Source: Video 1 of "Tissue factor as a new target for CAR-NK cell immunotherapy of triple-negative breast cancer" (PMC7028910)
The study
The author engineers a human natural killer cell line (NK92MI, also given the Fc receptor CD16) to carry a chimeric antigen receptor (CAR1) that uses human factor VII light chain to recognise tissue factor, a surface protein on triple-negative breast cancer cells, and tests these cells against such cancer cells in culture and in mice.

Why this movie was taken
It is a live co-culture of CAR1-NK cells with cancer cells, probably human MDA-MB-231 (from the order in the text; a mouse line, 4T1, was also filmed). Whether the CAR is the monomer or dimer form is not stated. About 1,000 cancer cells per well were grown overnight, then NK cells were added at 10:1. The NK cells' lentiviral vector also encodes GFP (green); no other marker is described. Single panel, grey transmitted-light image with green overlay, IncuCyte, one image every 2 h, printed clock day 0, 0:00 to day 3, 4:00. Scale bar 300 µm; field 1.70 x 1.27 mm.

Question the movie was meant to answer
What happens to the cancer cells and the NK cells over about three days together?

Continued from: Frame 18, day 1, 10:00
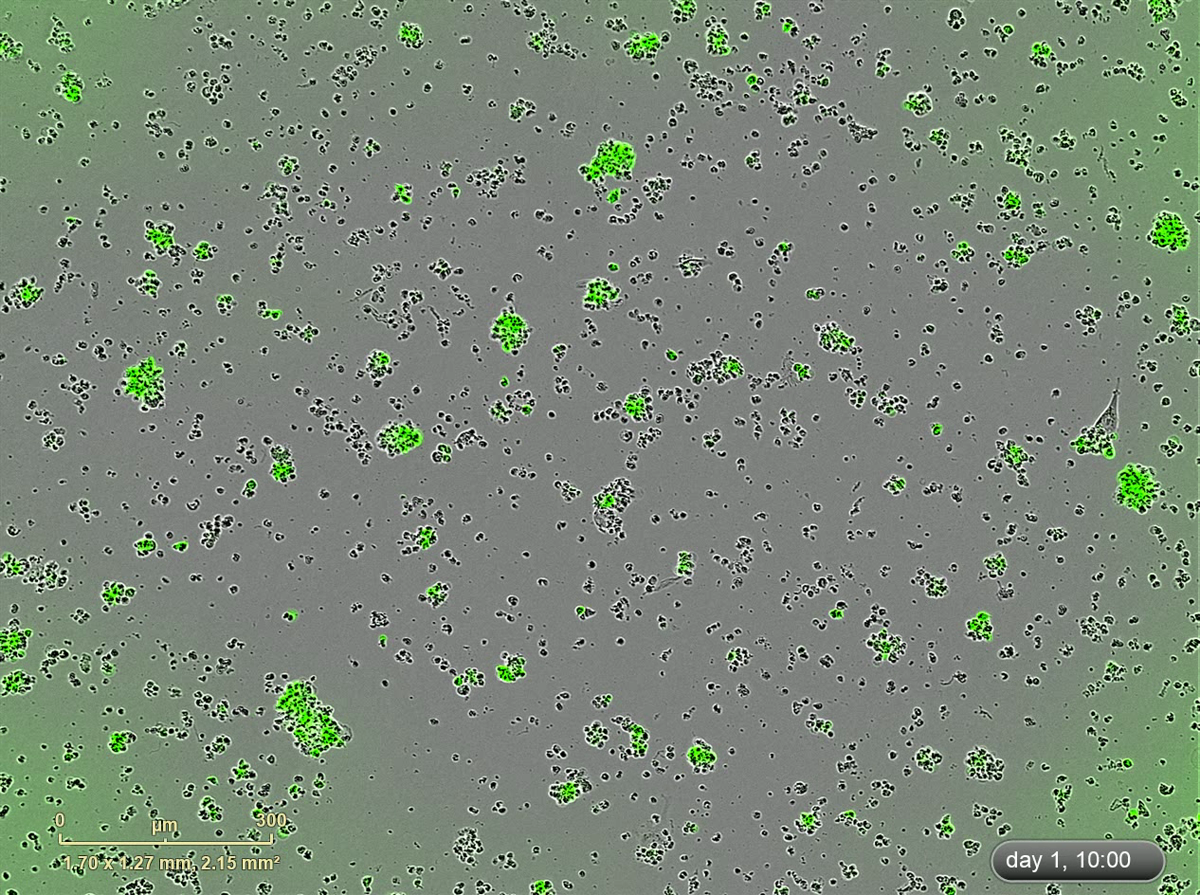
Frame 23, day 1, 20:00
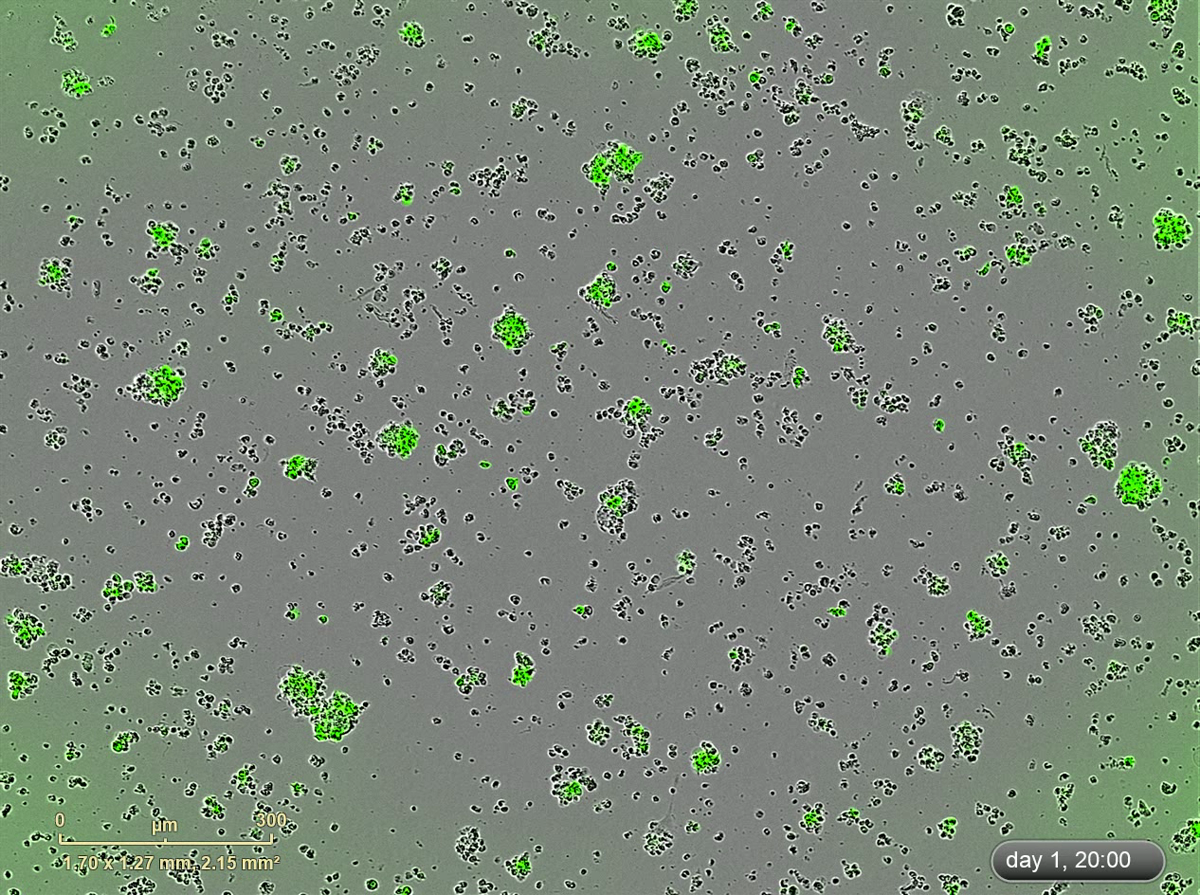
The fan-shaped cell near the far edge now probably dies, while at least one other cancer cell keeps moving. Its long, pointed process, present at 10:00, is gone by 12:00, leaving a short dome. By 14:00 the dome is a knobbly, granular mass against mostly GFP-weak NK cells, and it does not spread again by 20:00. Lost adhesion followed by a knobbly surface fits apoptosis, and granule-mediated killing could cause this after more than a day of contact, but a living cell pulled in under NK cells is not excluded. The granular body left by the second spindle cell also shrinks to a ball by 18:00, another possible death.

The cell beneath another GFP-bright clump behaves differently. It keeps thin processes and by 20:00 sends one about 40 µm out on one side. This is the clump the curved cell slipped under on the first day, so that cell has probably survived over 40 hours of contact. A few thin streaks elsewhere do not change and could be remnants left on the plate.

The NK cells mainly rearrange. The large fused clump bends and narrows at its waist by 18:00, with faint spread edges beside one lobe, so an attached cancer cell may still be pulling. Countable round cells in the same area are about a fifth fewer than at the start, partly because clumping hides them, so NK cells persist without visible expansion.

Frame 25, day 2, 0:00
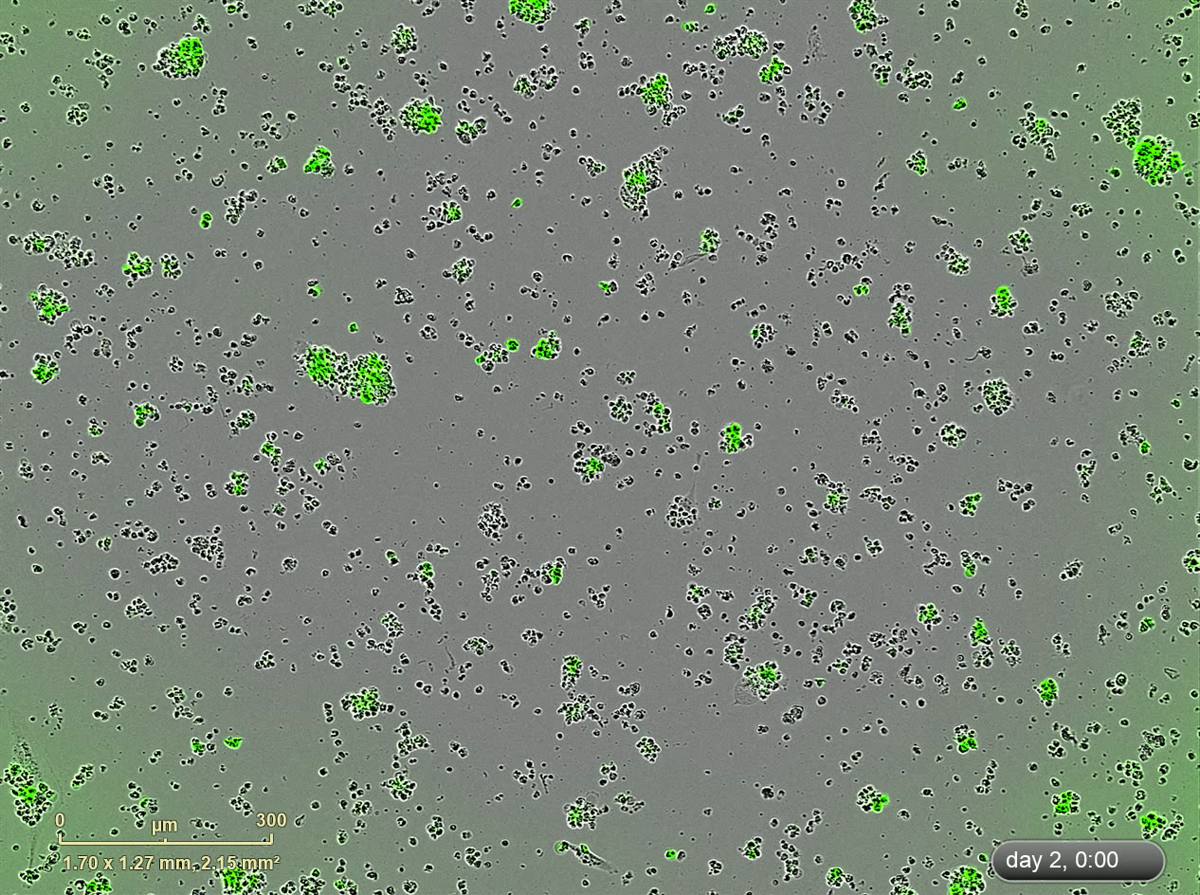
Some cancer cells are still spread and active among the NK cells after two days. By 22:00 a ruffled, GFP-negative sheet extends from one side of a GFP-bright clump, replacing the thin process seen on a different side at 20:00. Redirecting protrusion within two hours needs a working cytoskeleton, so the cell under the clump, probably the one that has been there since the first day, is very likely alive and repolarising. Contact with many NK cells for this long has not been enough to kill it; the NK cells on it may be forming few effective synapses.

At 0:00 the whole imaged area has jumped by about 450 µm, so the apparent shift of all clumps is not migration, and that cell is now out of view. The newly exposed strip holds an NK clump with long processes at both ends and an elongated cell near the edge, both probably cancer cells, but with no earlier history to follow.

The fused NK clump narrows at one lobe, then swings slightly, its lobes joined by GFP-weak cells. Neither clearance nor NK expansion is shown.

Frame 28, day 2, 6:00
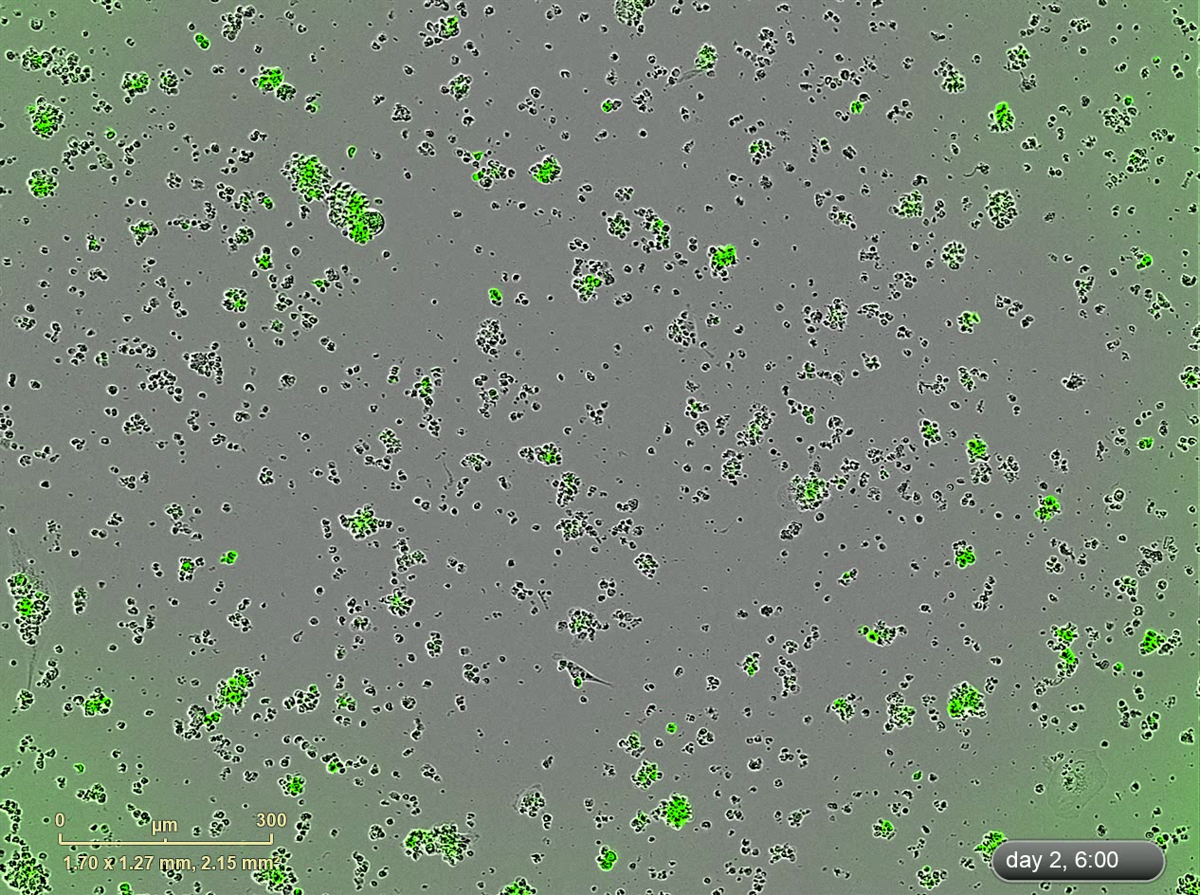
Several cancer cells are still alive after 54 hours, since they crawl and reshape under NK contact. The field jumps again, but measured against neighbouring clumps, one NK clump ringed by a thin, flat GFP-negative fringe advances steadily by about 60 to 70 µm, strengthening the idea that a motile cancer cell carries it. A spindle cell lower in the well becomes triangular with a long tapered process, and the clump at one edge keeps processes at both ends. A very broad, flat cell, newly in view, stays spread with a granular centre; it could be stressed, but is not visibly collapsing.

The large NK pair is apart by 2:00 and touches again by 6:00, so "fused" was too strong: its adhesion is reversible, though plate disturbance may have helped. A round, ring-like body shows within one lobe from 2:00 and bulges from its side by 6:00, about 30 µm wide and so two to three times the width of an NK cell. It could be a rounded or lysing cancer cell held in the clump, or a swollen NK cell. NK expansion is still not evident.

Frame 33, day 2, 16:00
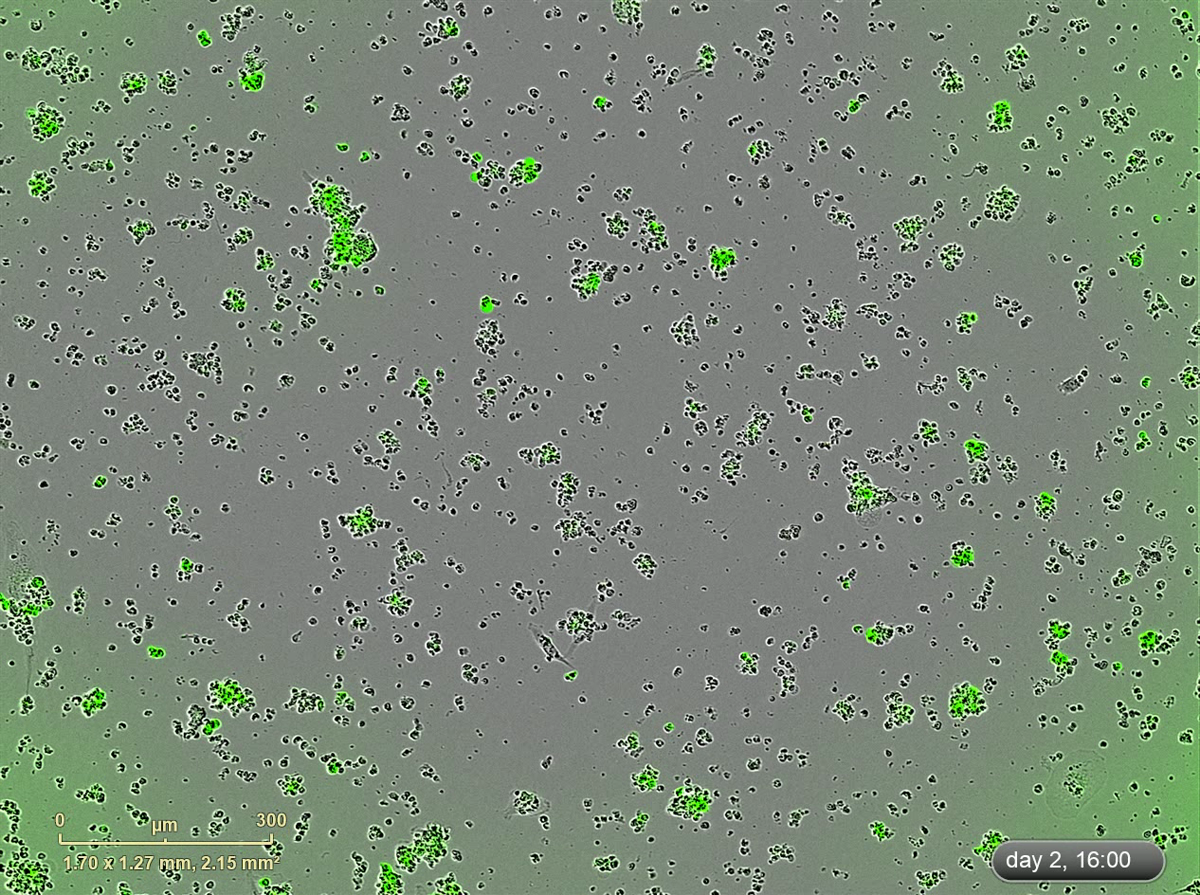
Cancer cells stay alive and motile at 64 hours despite repeated NK contact. The clump with the thin GFP-negative fringe moves another 80 µm or so, about 8 µm per hour. Two long processes reach out beside it at 10:00 and a flat sheet lies on one side at 16:00, as a crawling cell under NK cargo would show. The spindle cell turns, stretches at both ends and moves alongside an NK group, while the GFP-bright NK cells on it slip back to its tail. That NK group sends out its own thin process from 10:00, so a second living cancer cell is probably hidden beneath it. At the edge, the clump keeps a thin process and gains a flat, granular sheet opposite it. The very broad cell barely changes, so its granular centre is not progressing to collapse.

The NK pair separates at 8:00, rejoins by 10:00 and swings into one elongated mass by 14:00. A thin process then projects from its upper lobe and remains at 16:00, so a hidden cancer cell could be pulling on it after all. A round body, now 35 to 40 µm wide, again bulges from the lower lobe. If it is the earlier one, a membrane that bursts within minutes is unlikely, and a rounded cell is more probable. Neither clearance nor clear NK expansion is seen.

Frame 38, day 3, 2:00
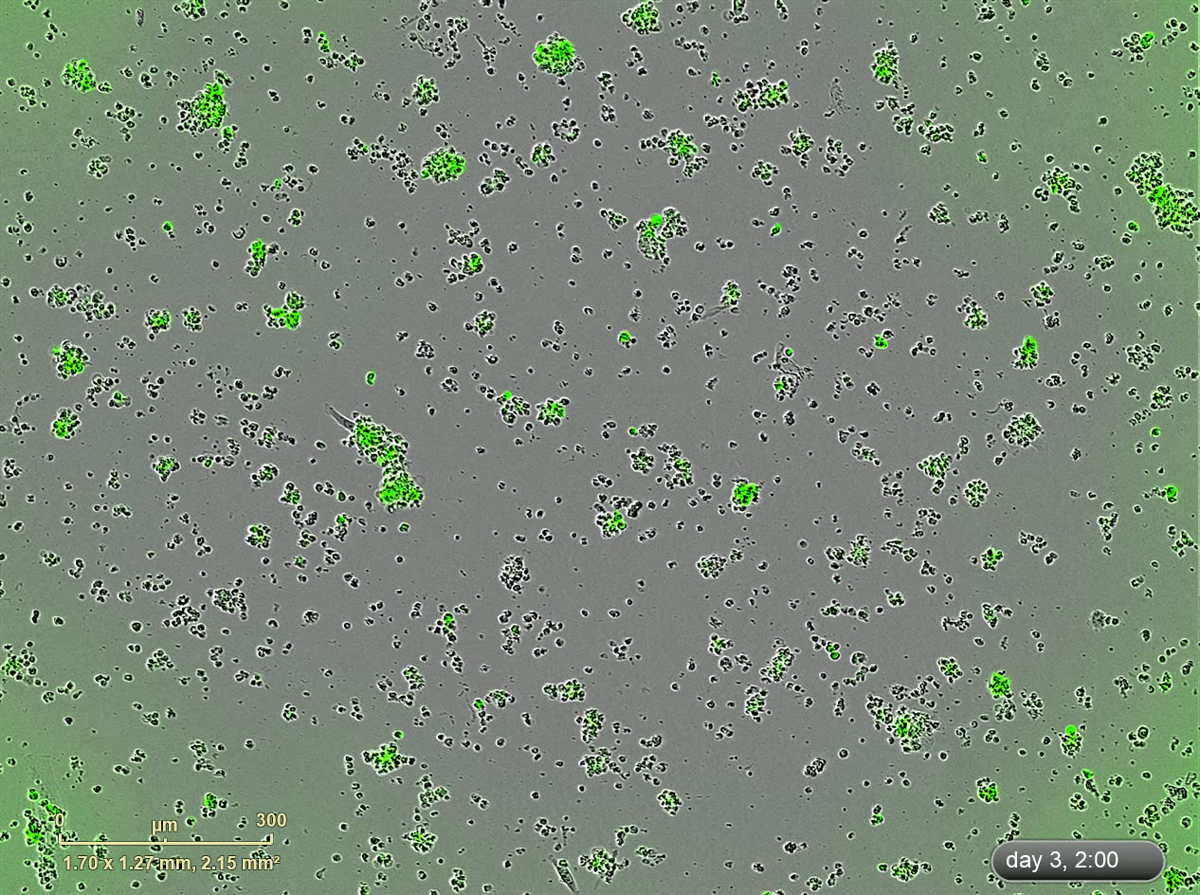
Several cancer cells are still active at 74 hours. The process from the large NK pair's upper lobe lengthens by 22:00 and is thicker at 2:00, while the pair swings and its waist narrows again. Ten hours of a maintained, reshaping process needs working adhesion and cytoskeleton, which strengthens the idea of a hidden cancer cell pulling on its NK cargo. The field has jumped about 350 µm; relative to neighbouring clumps, the pair has moved only about 30 µm.

The spindle cell crawls clear of a GFP-bright NK pair it had carried at its tail and remains elongated. A thin, ruffled GFP-negative cell with a GFP-positive NK cell beside it enters by 20:00, stretches between two NK groups, then moves over 100 µm in the last two hours, probably by crawling. Under the fringed clump the sheet is clear at 18:00, mostly covered by NK cells later, and still faintly visible at 2:00. A small granular cell toward the far edge rounds at 0:00 and spreads again by 2:00, so it is probably living and blebbing, not dying. The very broad cell is unchanged at 0:00, then out of view.

By 0:00 several NK clumps near one edge have joined into a mass, with stretched GFP-negative cells on its side. This is aggregation, not evidence of division.

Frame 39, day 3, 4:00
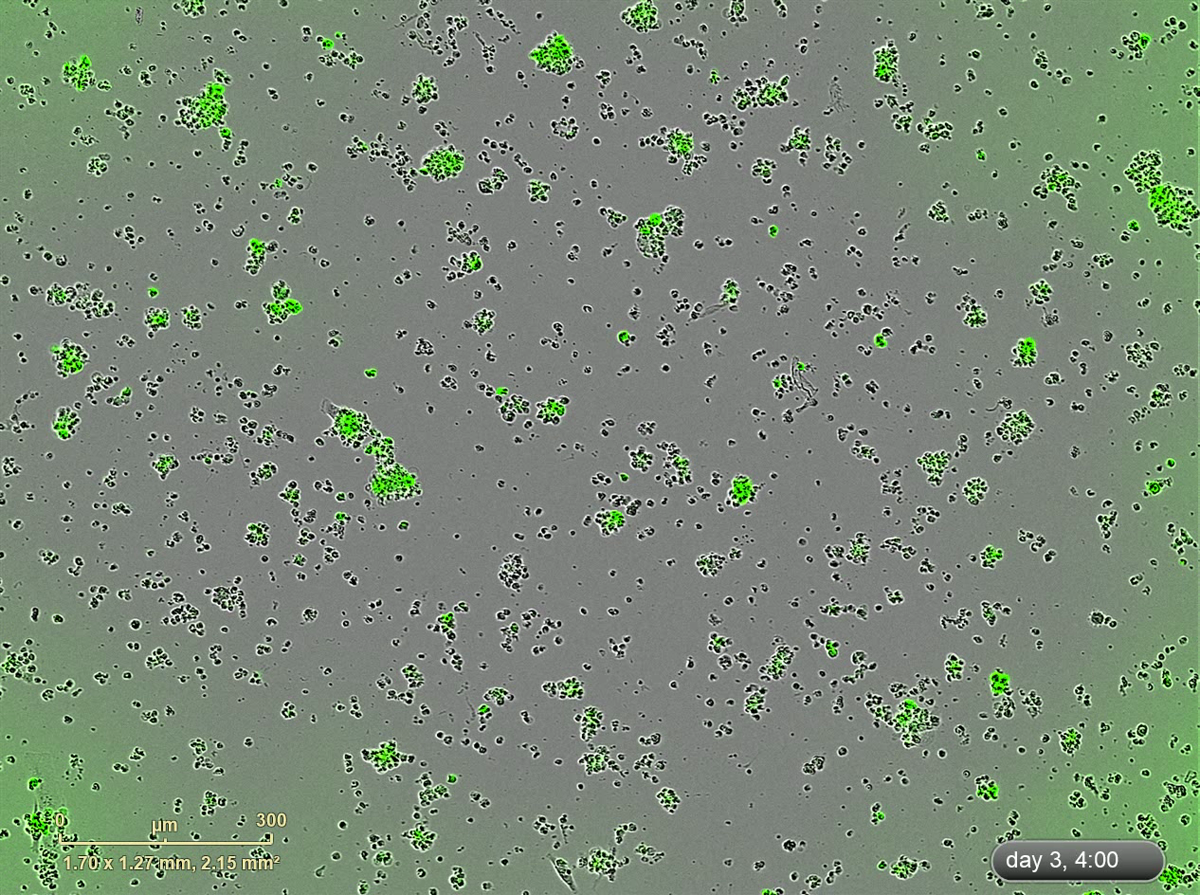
A cancer cell hidden in the large NK pair is probably still pulling at 76 hours. The process tip stays almost in place while the upper lobe advances about 30 µm toward it, leaving the process shorter and broader. The lower lobe follows by only about 10 µm, so the waist stretches into a chain of NK cells. This fits traction against a firm front adhesion, with NK-NK contacts transmitting part of the load. Faint balloon-like outlines around the lower lobe could be swollen NK cells or damaged target membrane.

Near the centre, the thin, ruffled GFP-negative cell moves roughly 40 µm past an NK group and becomes longer and wavier. Still accompanied by a GFP-positive NK cell, it is probably crawling and alive. The small granular cell toward the far edge draws in again, but it has rounded and spread several times since day 2, so this does not show death.

The movie ends with NK cells persisting but no visible expansion: countable round cells stay level over the last 28 hours. Spread cancer cells are few and scattered, and have not regrown into a layer. That fits killing or growth restraint, but without a control neither can be credited to the CAR. Clearance is incomplete.

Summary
CAR1-NK cells meet tissue factor-bearing cancer cells. In NK cells generally, such binding directs perforin and granzyme release, but neither can be seen here. From day 0, 0:00, NK cells greatly outnumber a few spread cancer cells, and NK clumps merge over the first 14 hours. Early shape loss is not always death: one spindle cell rounds up at 6:00 and appears spread again by 10:00. The best candidates for death come slowly: a thin-edged cell becomes a granular body between day 0, 10:00 and 16:00 and never visibly spreads again, and a fan-shaped cell loses its process and turns knobbly between day 1, 10:00 and 14:00. Other cancer cells endure. A curved cell first seen at day 0, 2:00 probably stays under one NK clump, sending out processes until at least day 1, 22:00. Crawling cells remain on days 2 and 3, one probably pulling on the large NK pair at day 3, 4:00. NK cells persist and regroup without visible expansion. Field jumps on days 2 and 3 break long-term tracking.

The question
The movie answers it partly. NK cells persist for 76 hours and stay in contact with cancer cells. A few targets are probably killed, as day 0, 10:00 to 16:00 and day 1, 10:00 to 14:00 suggest, but no death marker confirms this. Clearance is incomplete, as the crawling, reshaping cells at day 2, 6:00 and 16:00 and day 3, 2:00 show. The cancer cells form no layer by day 3, 4:00, which fits killing or growth restraint. In two other movies of the paper (Videos 2 and 4), adherent cells spread into large colonies on the same clock, so this imaging can show outgrowth. Their conditions are not stated to me, so they are not proper controls, and nothing here can be credited to the CAR. NK expansion is not shown: in a fixed area, countable round cells fall by about a fifth over the first two days, partly through clumping, then stay level.

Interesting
Cancer cells may carry NK clumps. A fringed clump moved at about 8 µm per hour on day 2, and another followed a spindle cell on day 1. Survival under contact has a possible cause: parental NK-92 cells degranulate little against MDA-MB-231, which lacks the adhesion molecule CD56 and forms few synapses (PMC6584531). Damage may also need several hits close together, as shown for T cells on solid tumour cells (PMC8410835). Carrying is moderately sure; the cause is a guess. Label the cancer cells, stain tissue factor, and image calcium and CD107a.

GFP-bright area rises until about day 0, 10:00, as clumps form, then falls by about a third by day 1, 10:00, and later clumps often look mixed. CAR-vector silencing, mixing with GFP-weak cells, loosened packing or bleaching could explain this. Low confidence; measure GFP and surface CAR by flow cytometry over time.

NK-92 cells can double in under 30 hours (PMC12191011) and NK92MI makes its own IL-2, yet round-cell numbers do not rise here. Division may be slow, or balanced by death, as smooth GFP-bright balloons might suggest. Moderate confidence, as cells stack in clumps; use dye dilution, a death dye and NK-only wells.

